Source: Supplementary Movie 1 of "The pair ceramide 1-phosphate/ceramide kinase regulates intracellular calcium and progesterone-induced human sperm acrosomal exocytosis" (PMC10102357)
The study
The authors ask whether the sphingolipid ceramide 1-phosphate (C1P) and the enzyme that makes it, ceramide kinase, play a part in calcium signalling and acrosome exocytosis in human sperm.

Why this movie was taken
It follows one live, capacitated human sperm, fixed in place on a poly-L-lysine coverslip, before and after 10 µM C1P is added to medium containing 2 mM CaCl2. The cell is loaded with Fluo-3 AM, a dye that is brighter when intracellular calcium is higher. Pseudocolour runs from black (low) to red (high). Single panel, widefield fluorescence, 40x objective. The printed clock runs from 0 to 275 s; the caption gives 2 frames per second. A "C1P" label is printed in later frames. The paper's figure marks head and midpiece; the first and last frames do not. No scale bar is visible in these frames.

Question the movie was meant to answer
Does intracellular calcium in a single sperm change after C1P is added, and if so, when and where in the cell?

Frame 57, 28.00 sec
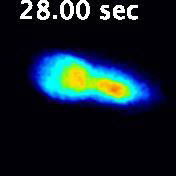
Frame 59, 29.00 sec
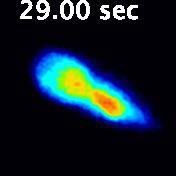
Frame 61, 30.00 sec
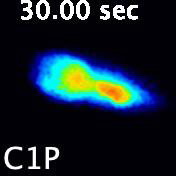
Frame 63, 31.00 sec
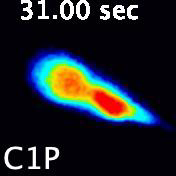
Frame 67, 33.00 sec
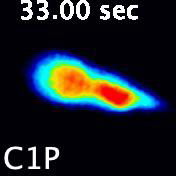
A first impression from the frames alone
A large, delayed calcium rise starts about 10 s after the C1P label and fills the head and neck almost at once. Seen: Fluo-3 in the rear head, neck and start of the flagellum jumps between 40 and 40.5 s. Rear head and neck reach the display ceiling by about 42 s, and the signal is broadest near 50 to 55 s. According to the earlier notes, neither companion cell makes this rise, so a shared disturbance does not explain it. The fast start followed by a slower climb over the acrosome suggests a threshold event that is then amplified or spreads. Inference: C1P may need several seconds to partition into the membrane, or a slow entry may load a store that then releases. The onset site is hidden because the midpiece was already near the ceiling.

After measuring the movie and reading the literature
A second calcium rise from tail to head
In one of three sperm given the lipid C1P, calcium that had already stepped up once jumped again about ten seconds later, first in the start of the tail and midpiece and about two seconds later at the front of the head.

First, the limits. This event occurs in 1 of 3 cells. No vehicle, calcium-free or blocker movie exists, so whether C1P causes it, and how, is untested.

The jump itself is there. Signal climbs from about 39.5 s, gains 10.7% in one frame at 40.5 s against 0.4% frame noise, and stands 53% higher by 50-55 s on an ordinal colour scale. The two companions change by +1.2% and +0.7% when the jump occurs. The cell is nearly still and core and halo brighten together, which defocus would not give. I take it as a real calcium rise in one cell.

Two parts of the first description change. This is not a delayed first response: 3 of 3 cells brighten within a second of the label, and the 40 s event is a second rise about 9 s later. That first step comes with displacement, so it may partly be flow or focus. Nor does calcium fill head and neck at once. The core is clipped, but the dim edges are not. Among pixels with matched start and end colours, the flagellum reaches half its rise at 40.4 s, midpiece 40.8, neck 41.1 and head tip 42.1 s. Across overlapping colour windows the flagellum leads the tip in 21 of 21, the midpiece in 26 of 26, the neck in 23 of 23. The first step is near-simultaneous in both companions and, after rough registration, in this same cell, so the method does not create the lag. Against a neat wave: head flank precedes tip in only 9 of 23 windows, and lags among flagellum, midpiece and neck can shrink below one frame. What is seen is 'rear before front', no finer.

A plausible biology is calcium entering the flagellum and midpiece, then amplified toward the head by the neck store. The authors' population blocker data and model fit, but release beginning at the neck, a spontaneous oscillation, or gradual delivery by micro-injection remain open. Slow membrane partition is less attractive because the lipid was short-chain C2-C1P.

The paper shows this cell at 33, 41 and 45 s and says kinetics differ between cells, but skips the onset and its direction. Tail-to-head spread with a 2.5-2.8 s lag is established in mouse sperm; staged signalling is proposed for human sperm with progesterone; the opposite direction is also cited. This is a new single-cell case of a known kind. Raw, faster, unsaturated imaging with vehicle would test it.

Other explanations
1. Focus or lamp change at 40 s: about 5%. Against: no step in the two companions, which share the 30.5-31 s step and 36.5 s drop; core and halo both grow; shift at most 0.6 px. A local tilt of this one cell is not fully excluded.
2. Posterior-first order is an artefact of clipping or of the tail coming into focus: about 20%. Against: colour-matched pixels, near-simultaneous first step in 3 of 3 cells; midpiece and neck, without the tail, still lead the tip in 26 of 26 and 23 of 23 windows. For: the fastest region is the freest-moving one, and the same-cell control depends on rough registration.
3. Gradual delivery of C1P by micro-injection sets the delay: about 25%. Explains delay, less easily the abruptness or the absence in companions. Slow membrane partition is weakened by the short-chain C2-C1P used.
4. Spontaneous oscillation, or response to the injection itself: about 25%. No vehicle movie. The first step comes with displacement, so it is itself ambiguous between calcium, flow and focus.
5. Store release starting at neck/midpiece and spreading both ways: about 25%. Flagellum precedes midpiece in 21 of 21 windows, but by as little as 0.08 s, so this is barely opposed.
Rivals 3-5 overlap with each other and with the preferred reading; they do not sum to 100%.

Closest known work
Nearest: PMC2775032 (opened). Mouse sperm, BSA: calcium starts in the principal piece and reaches the head 2.46-2.76 s later, needs CatSper1; ionomycin and ATP rise everywhere at once; 17% of cells have a second response more than 2 min later. Same: tail-first, seconds-scale lag. Left as new: human sperm, C1P, and a posterior-first second rise only 9 s after a near-simultaneous first step, in one cell.
PMC4487447 (opened): human sperm, progesterone, biphasic; proposes CatSper influx then neck-store mobilisation and store-operated entry. Differs: slow second phase; prolonged responses simultaneous in midpiece and rear head/neck.
PMC8347727 (opened): human sperm, progesterone; several single-cell response types and a 3D diffusion model. Differs: slow repeats.
PMC10266451 (opened): transient then oscillations; regions drawn on rear head/neck only.
PMC11560130 (opened): cites the opposite direction, head to midpiece, for progesterone-induced exocytosis; speaks against a general tail-first rule.
PMC10102357: source, opened.
Xia et al. 2007 is known here only through citations.

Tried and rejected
Global focus or lamp change (rejected). Repeated frames (none). Neighbour-cell fragment in Video3 as internal control: too dim and cut by frame and label. Shared noise to prove the three cells lie in one field: correlated only around 31-36 s (0.61, 0.60, 0.96), weak elsewhere, so not proved. Axis kymograph half-times: clipped core and nonlinear colours, replaced by matched colour classes. A continuous wave along the head: rejected, flank before tip in 9 of 23 windows. Localising the 39-40 s foot: the two sides of the midpiece fluctuate in opposite senses. Absolute F/F0: not recoverable.

